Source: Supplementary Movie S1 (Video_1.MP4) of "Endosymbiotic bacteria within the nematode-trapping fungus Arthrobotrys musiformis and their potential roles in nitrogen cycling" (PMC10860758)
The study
The authors isolate strains of the nematode-trapping fungus Arthrobotrys musiformis from soils and other habitats in Yunnan, China, and ask whether bacteria are associated with the fungus, which ones, and what they might do.

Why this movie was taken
It belongs to the microscopy test for the presence or absence of bacteria in living hyphae. Fresh mycelium grown for 4 days on potato dextrose agar was stained for 15 min in the dark with SYTO9, a green-fluorescent nucleic acid dye that can label fungal as well as bacterial nucleic acids, then spread on a slide and filmed by widefield fluorescence (Leica DM4000B, mercury lamp). Single green channel, one field of view. The strain is not stated. Scale bar 10 µm, printed in the first frame; it is absent from the last. The frame interval and real duration are not stated.

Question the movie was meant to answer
What stained structures are visible inside a living hypha, what are their sizes, and do any of them change position over time?

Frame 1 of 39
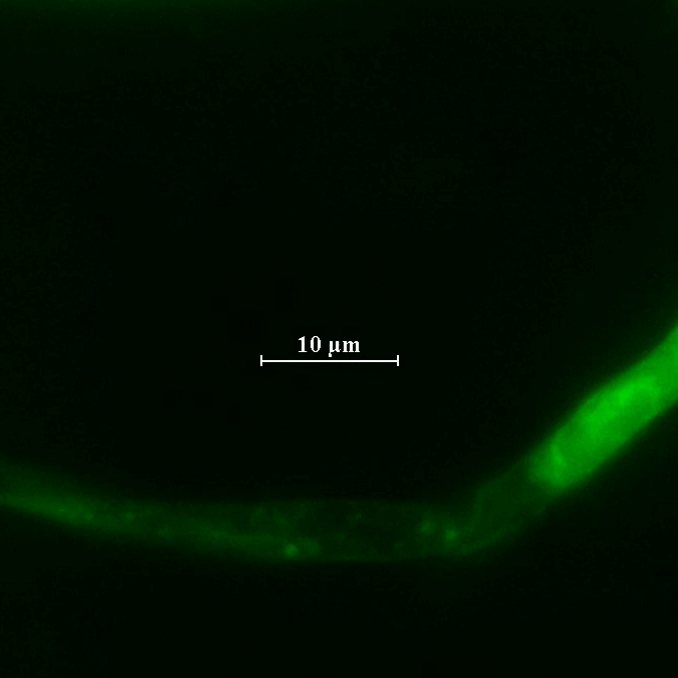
The subject is a living hypha of *Arthrobotrys musiformis*, an ascomycete that feeds on organic matter and also traps nematodes. In such fungi, cross-walls (septa) divide the hypha into compartments, and a central pore lets cytoplasm and organelles pass unless it is plugged. Motors on microtubules and actin, together with pressure-driven flow, move nuclei, mitochondria and vesicles, while vacuoles fill much of the older compartments. SYTO9 binds DNA and RNA, so nuclei, mitochondrial nucleoids, RNA-rich cytoplasm and any bacteria inside could all stain. The experiment asks which stained bodies lie within the hypha, how large they are and whether they move.

Here the hypha is about 4 µm wide and its contents are uneven. One stretch past the bend stains strongly and almost uniformly, then ends abruptly, probably at a septum; it may hold denser, RNA-rich cytoplasm or have taken up more dye through a damaged membrane. The neighbouring stretch stains weakly, with thin strands around darker spaces that are probably vacuoles. It contains several stained spots of roughly 0.5–1 µm, near the bend and along the lower side. That size suits bacteria, but also small organelles or compact nuclei, so staining alone cannot identify them. Movement cannot be judged from one frame.

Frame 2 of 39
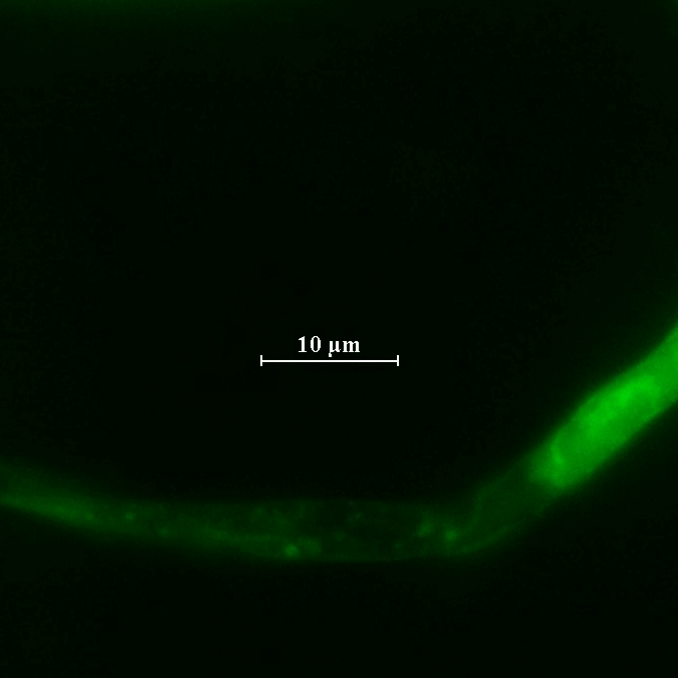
The hypha keeps the same internal arrangement over this single step. The strongly stained stretch still ends at the same place, and the body on the lower wall and the inner body at the bend hold their positions to within what can be resolved. Slight differences in the finer spots and strands are no more than a focus or compression difference could produce, so they do not count as transport. The outer body at the bend is the exception: a smaller lobe, barely visible before, now extends from it toward the lower wall and away from its inner neighbour. One step cannot show whether that lobe moved or only came into focus.

The persistence of the other bodies suggests that they are discrete structures rather than momentary noise. Their stillness does not separate the candidates: bacteria held in cytoplasm, nuclei and organelles between motor-driven runs could all stay put over so short a step, and the real interval is unknown. There is also no sign of bulk cytoplasmic flow, which would have carried neighbouring bodies along together.

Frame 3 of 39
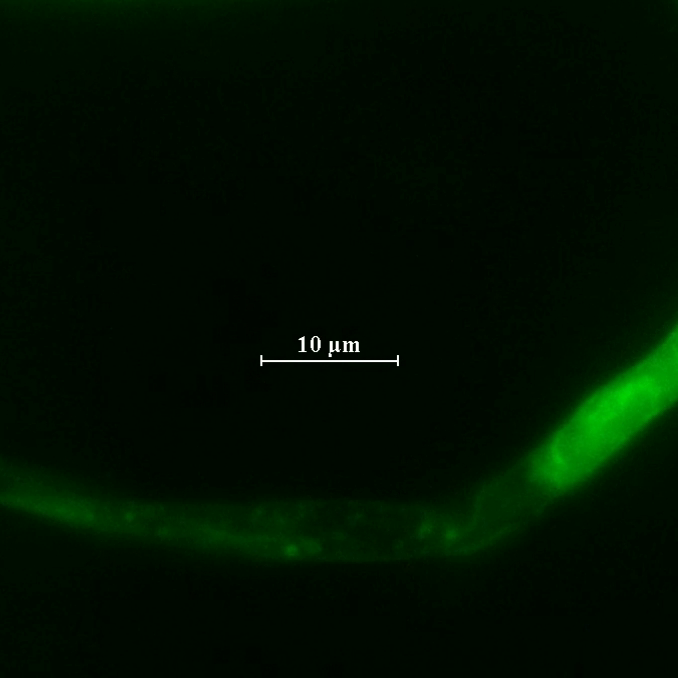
The hypha shows no resolvable transport over this step. The paired bodies at the bend, the brighter one along the lower wall and the small spot farther along the weakly stained stretch all keep their places, and the strongly stained stretch keeps its sharp edge. One thin strand between the bend and that edge looks fainter, but this is within compression or focus flicker, so it is not evidence that a vacuole or its surrounding cytoplasm has rearranged.

A submicrometre particle floating freely in watery vacuolar sap should jitter by Brownian motion. If the frames are far enough apart to catch that, the stillness would suggest that these bodies are held in the thin cytoplasm around the vacuoles or tethered to the cytoskeleton. Because the interval is unknown, this remains a guess, and it would fit non-motile bacteria as well as fungal organelles.

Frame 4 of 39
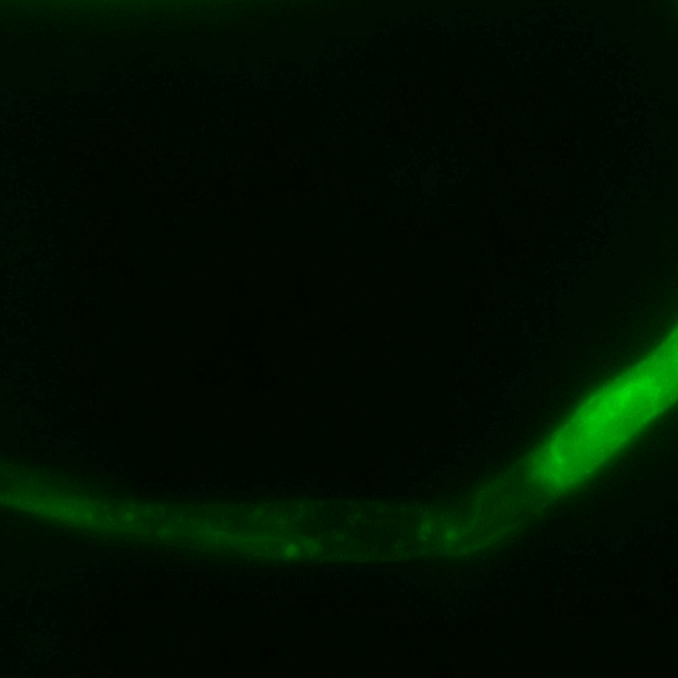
The hypha again shows no resolvable transport along the compartment: the inner body at the bend and the body on the lower wall stay in place, as do the thin strands beside the bend and the sharp edge of the strongly stained stretch. Fine texture inside that stretch and among the faintest spots differs slightly, but not beyond focus or compression flicker, so I would not read it as cytoplasm or vacuoles rearranging.

At the bend, the smaller lobe of the outer body now stands off more clearly toward the lower wall, displaced by about 0.2 µm. That is near the resolution limit, so it is only a place to watch. The scale bar disappears at this step, but the three labelled frames differ from one another in noise and fine detail much as later separate images do. They are therefore successive views of the living hypha rather than one held picture, and their stillness counts as evidence. The bodies could still be bacteria, compact nuclei or other nucleic-acid-containing organelles.

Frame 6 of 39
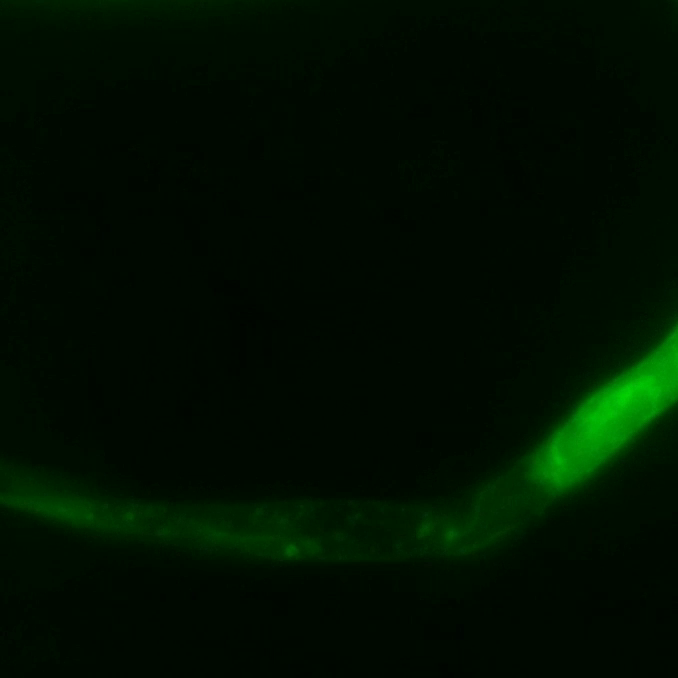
The hypha still shows no net transport of its stained bodies. The body on the lower wall, the inner spot at the bend and the small spot farther along the weakly stained stretch all stay put, and the strongly stained stretch keeps its sharp edge. There is therefore no sign of streaming along the compartment or of dense cytoplasm spilling past that edge, which fits a closed septum but does not demonstrate one.

The one place worth watching is the outer body at the bend, whose two lobes look slightly merged and tilted compared with before. It could be two adjoining particles jostling, or one irregular organelle turning a little in place, but the change is near the limit set by focus and compression, so I would not count it as movement yet. Even if real, such a local shift would suit a bacterium or a fungal organelle equally well.

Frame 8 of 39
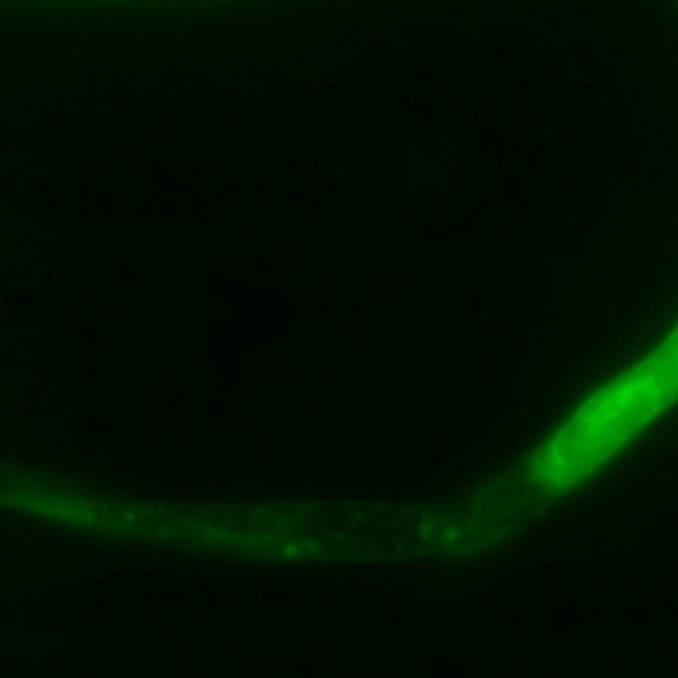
The hypha still moves none of its stained bodies along the compartment, but one part of the outer body at the bend has moved locally. Its smaller lobe, which pointed away from the inner neighbour, now points straight toward the lower wall, a shift of about 0.45 µm. The larger lobe moves much less, and the inner neighbour and the body on the lower wall stay put, so a focus change or drift of the whole hypha would not explain it. Either a small particle is shifting around a larger one, or one lobed organelle is turning in place. Thermal jiggling in a confined space would be enough to do this, and a single swing gives no sign of directed transport.

The medium around the hypha shows no resolvable stained particles, so there is no sign of many free bacteria drifting past. The bodies therefore seem to belong to the hypha, but widefield imaging projects its depth, so cells stuck to the outer wall are not excluded.

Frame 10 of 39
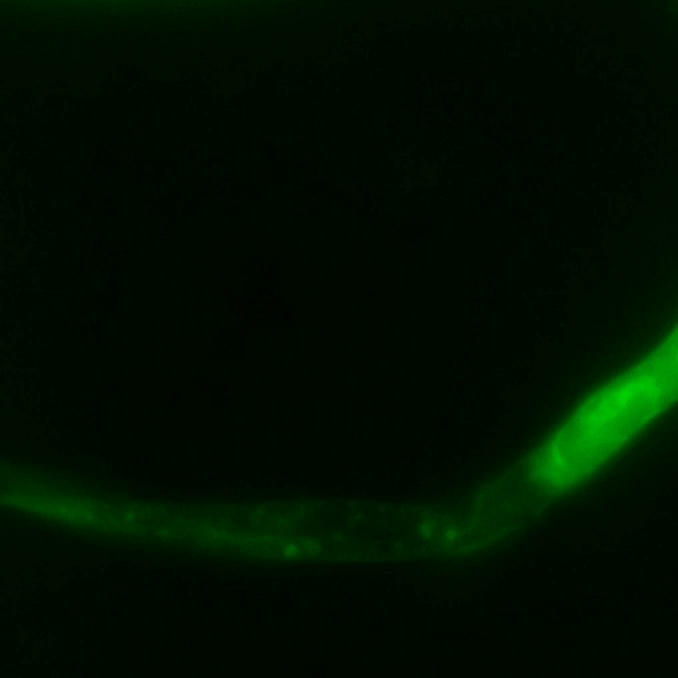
The hypha still moves none of its larger stained bodies along the compartment: the inner body at the bend, the one on the lower wall and the small spot farther along all keep their places. The smaller lobe of the outer body lies closer against the larger one, so the two are less distinct, and it leans slightly toward the inner neighbour. This continues the swing seen just before rather than reversing it, although the step itself, about 0.1 µm, is below what can be resolved.

The strongly stained stretch is less uniform than I first described. A curved, brighter band lies just inside its edge and a brighter strip runs along the upper side, partly surrounding a slightly dimmer, elongated region. These features persist over the interval, so they are probably real structure, perhaps dense cytoplasm pressed around a vacuole. The band could instead be material gathered beside a septum. Either arrangement could be fungal, so strong staining here need not mean bacteria. Its stability also gives no sign of cytoplasm mixing or flowing across the edge.

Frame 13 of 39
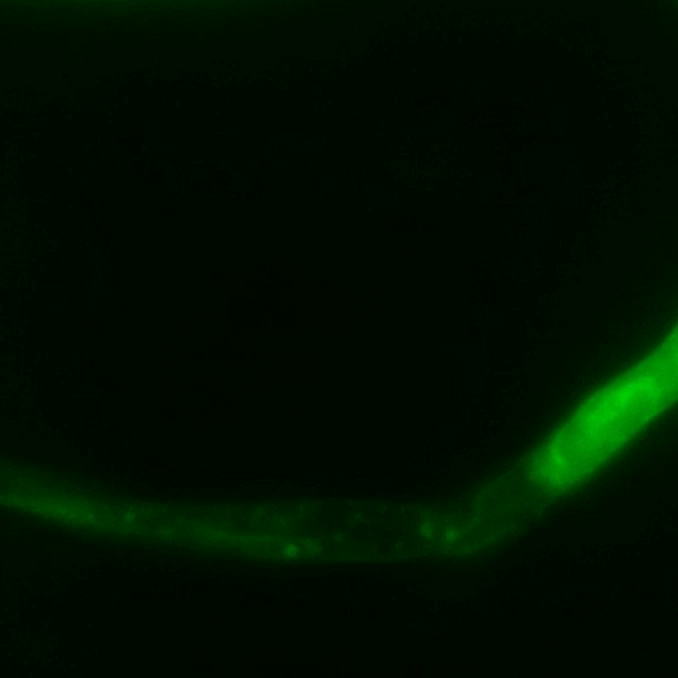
The hypha shows no resolvable change over this interval. The stained bodies at the bend and on the lower wall, and the small spot farther along, all stay in place. The curved band inside the strongly stained stretch looks a little shorter and softer, but this is within focus and compression flicker, so I would not read it as cytoplasm rearranging.

The staining contrast between the two stretches also persists, with no visible brightening on the weak side of the edge. This fits stable differences in nucleic-acid content or dye access, but a bound dye would redistribute slowly even through an open septal pore, so it says little about whether the pore is plugged. With the real interval unknown, the lack of transport could mean anchored bodies, a quiet or stressed compartment, or simply too short a recording, and none of these separates bacteria from fungal organelles.

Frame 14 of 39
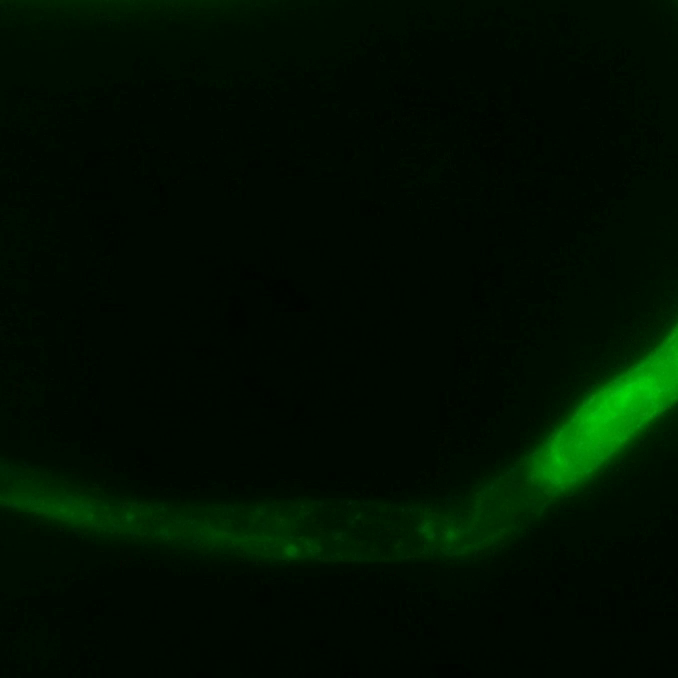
The hypha again carries none of its stained bodies along the compartment: the inner body at the bend, the one on the lower wall and the small spot farther along all keep their places, and the strongly stained stretch keeps its edge and curved band.

The outer body at the bend does change. Its smaller lobe moves about another 0.2 µm and now lies on the side facing the inner neighbour. Since it last pointed the opposite way it has crossed roughly 0.7 µm, through intermediate positions and mostly in one direction, while the neighbour less than 2 µm away has stayed put. I would now count this as real local movement. Either a small particle is pivoting around a larger one, or one lobed organelle is turning. Confined thermal motion, a tether with some slack or a short tug from a motor could each produce it, and because the real interval is unknown its speed cannot separate them. Such movement would suit a bacterium or a fungal organelle equally well and does not require a cell that propels itself.

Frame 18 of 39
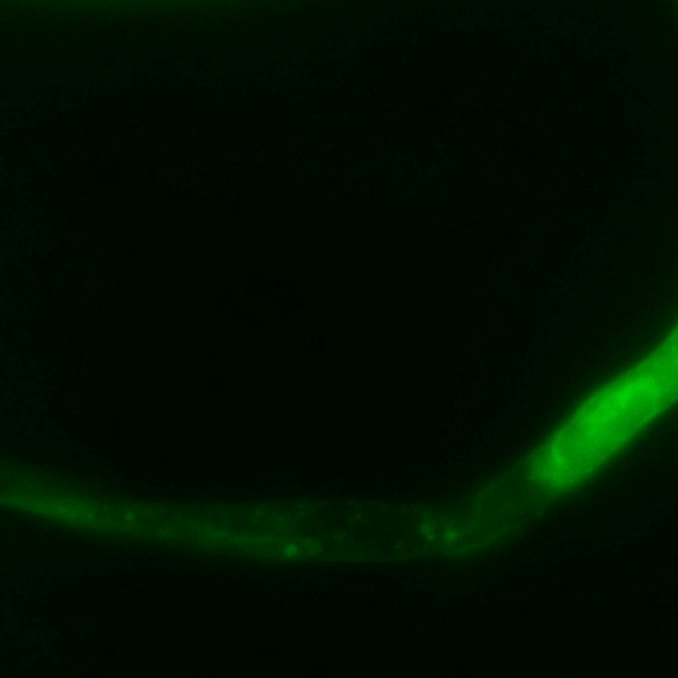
The hypha still keeps its main stained bodies in place: the inner body at the bend, the one on the lower wall and the small spot farther along show no net displacement. The smaller lobe of the outer body stays on the side facing the inner neighbour, so its earlier swing has paused or continues only by amounts too small to resolve. The strongly stained stretch also keeps its edge, curved band and dimmer elongated centre, again suggesting a stable internal structure rather than mixing cytoplasm.

The finer contents of the weakly stained stretch are less certain. A faint spot near the lower wall, just before the bend, stands out slightly more, but at an unchanged position. The specks and strands among the dark, probably vacuolar spaces vary a little in contrast without any speck following a path, so I would not call it transport. These faint specks could be organelles or bacteria lying in thin cytoplasm around vacuoles, and SYTO9 cannot settle which.

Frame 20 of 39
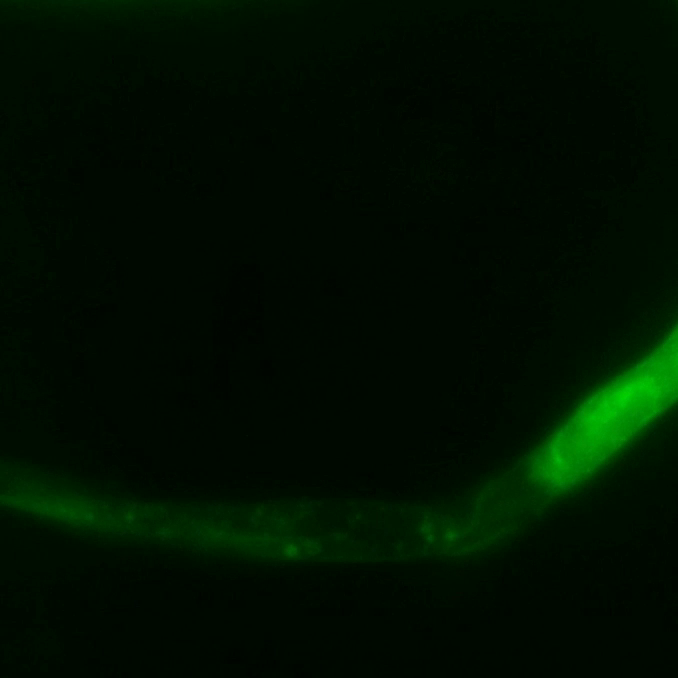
The hypha again transports nothing along the compartment. The inner body at the bend, the one on the lower wall and the small spot farther along all hold their places, and the strongly stained stretch keeps its edge and curved band. The faint spot near the lower wall before the bend also remains at its site with little change.

The outer body at the bend separates into two distinct lobes, with centres about 0.8 µm apart. Its inner neighbour and the strands beside it do not sharpen at the same step, so focus alone is an unlikely cause. The smaller lobe has drawn slightly away from the larger one toward the lower wall, or has come closer to the focal plane, and it still lies on the side facing the inner neighbour.

The smaller lobe has changed sides since the early frames without leaving the larger one, which fits two touching or tethered bodies, or one constricted body that turns. A dividing bacterium could look like this, but so could paired organelles, and no division is visible.

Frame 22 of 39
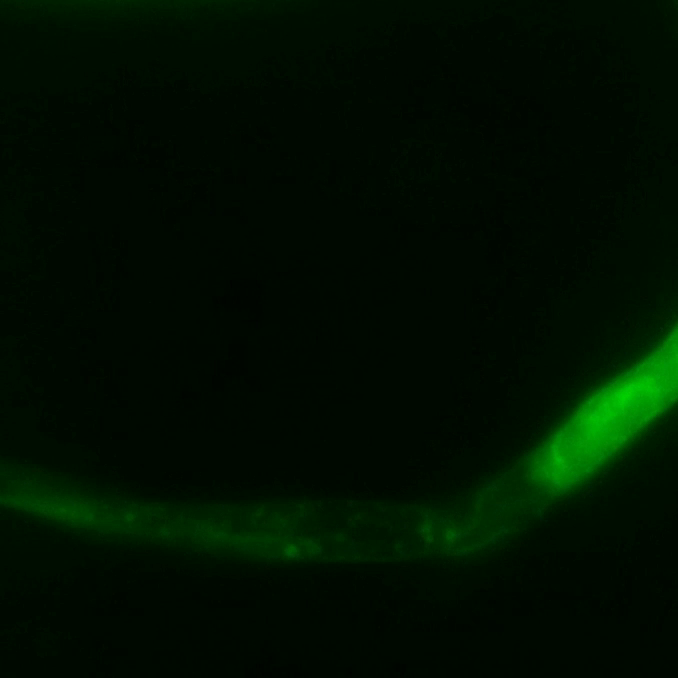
The hypha shows no resolvable transport over this interval. The outer body at the bend, its inner neighbour, the body on the lower wall and the small spot farther along all stay in place. The strongly stained stretch keeps its edge and curved band, so nothing suggests cytoplasm moving between the two stretches. Slight softening of the inner body and nearby faint specks is within focus or compression flicker.

The body on the lower wall has a fainter, rounded companion about 1 µm across on its bend side, present at both ends of the interval. The pair could be two organelles, two bacteria, or a stained body beside a small vacuole rimmed by thin cytoplasm. Their unchanged spacing suggests that both are confined, or simply that too little time has passed. SYTO9 staining and position alone cannot decide between these identities.

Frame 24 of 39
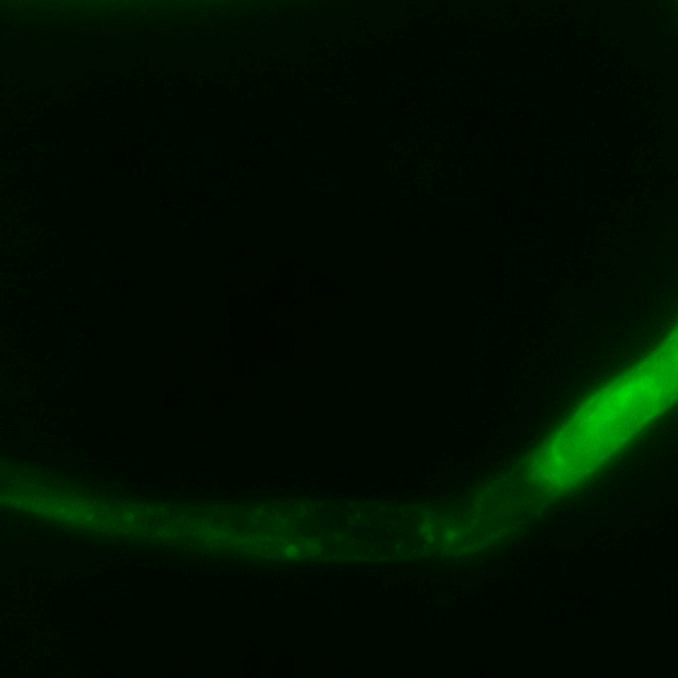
The hypha again carries none of its main stained bodies along the compartment: the pair at the bend, the body on the lower wall and the small spot farther along keep their places, and the strongly stained stretch keeps its edge and curved band.

The fainter contents differ slightly. Beyond the small spot, away from the bend, one or two specks stand out more clearly within the stained strip, while another speck on the bend side of that spot has faded. These could be small organelles or bacteria shifting in depth within peripheral cytoplasm, but none can be followed from one place to another, and the change is within focus and compression flicker.

The companion beside the lower-wall body has lost its clear rounded outline, so my suggestion of a small vacuole rimmed by cytoplasm now has weaker support; a second faint body or a patch of stained cytoplasm would fit as well.

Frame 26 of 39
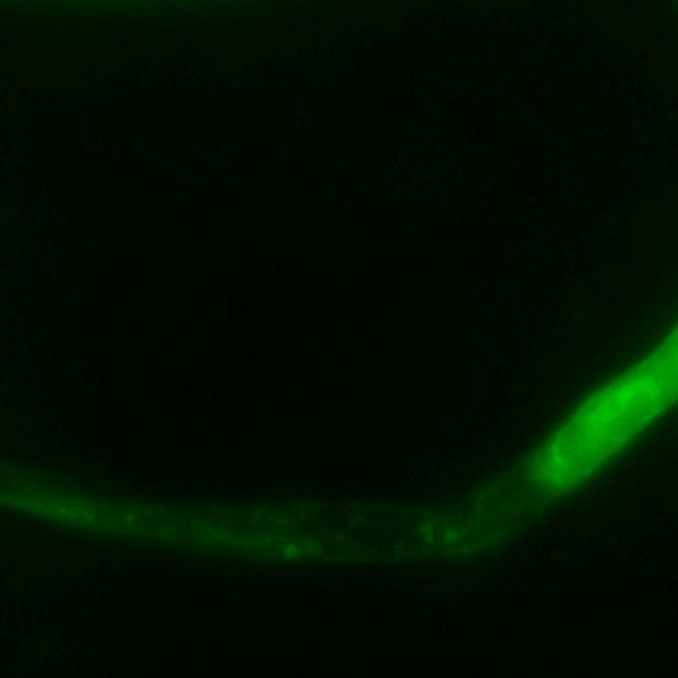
The hypha again moves none of its main stained bodies: the pair at the bend, the body on the lower wall and the small spot farther along all hold their places, and the strongly stained stretch keeps its edge and internal band. The specks that stood out beyond the small spot have softened back into the stained strip, so their earlier prominence was probably flicker rather than organelles or bacteria shifting in depth.

Outside the hypha, a very faint speck is now visible in the medium beside the strongly stained stretch, where none could be seen before. It could be a free bacterium or a stained fragment drifting into focus, but it is barely above background and has no visible path, so compression could also produce it. If it returns and moves, it would qualify my earlier statement that the medium holds no resolvable stained particles. It would not show that the bodies inside the hypha are bacteria.

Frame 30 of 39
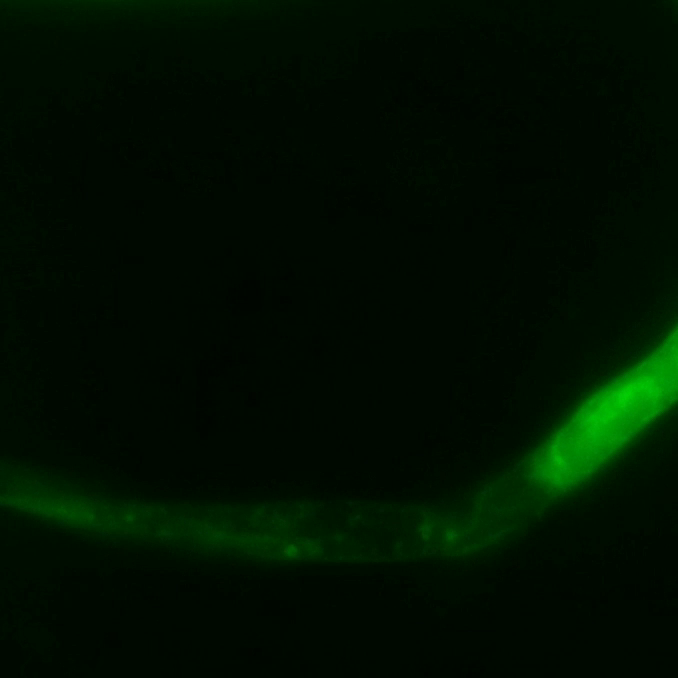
The hypha again transports none of its stained bodies along the compartment, but the smaller lobe of the outer body at the bend swings back. It leaves the side facing the inner neighbour, draws closer to the larger lobe and now points straight toward the lower wall, a shift of about 0.3 µm. The inner neighbour, the lower-wall body with its faint companion and the small spot farther along do not share the change, and the strongly stained stretch keeps its edge and internal band. Movement that reverses without leaving the larger lobe fits confined jiggling or a slack tether better than a motor-driven run along the hypha. The faint spot near the lower wall before the bend is slightly dimmer at the same site, so it is probably a weakly stained, stationary structure.

The speck in the medium stayed at one site briefly and has faded to a blurred trace near the limit of detection. A free bacterium or stained fragment could be leaving the focal plane. It gives no evidence of swimming or of bacteria leaving the hypha.

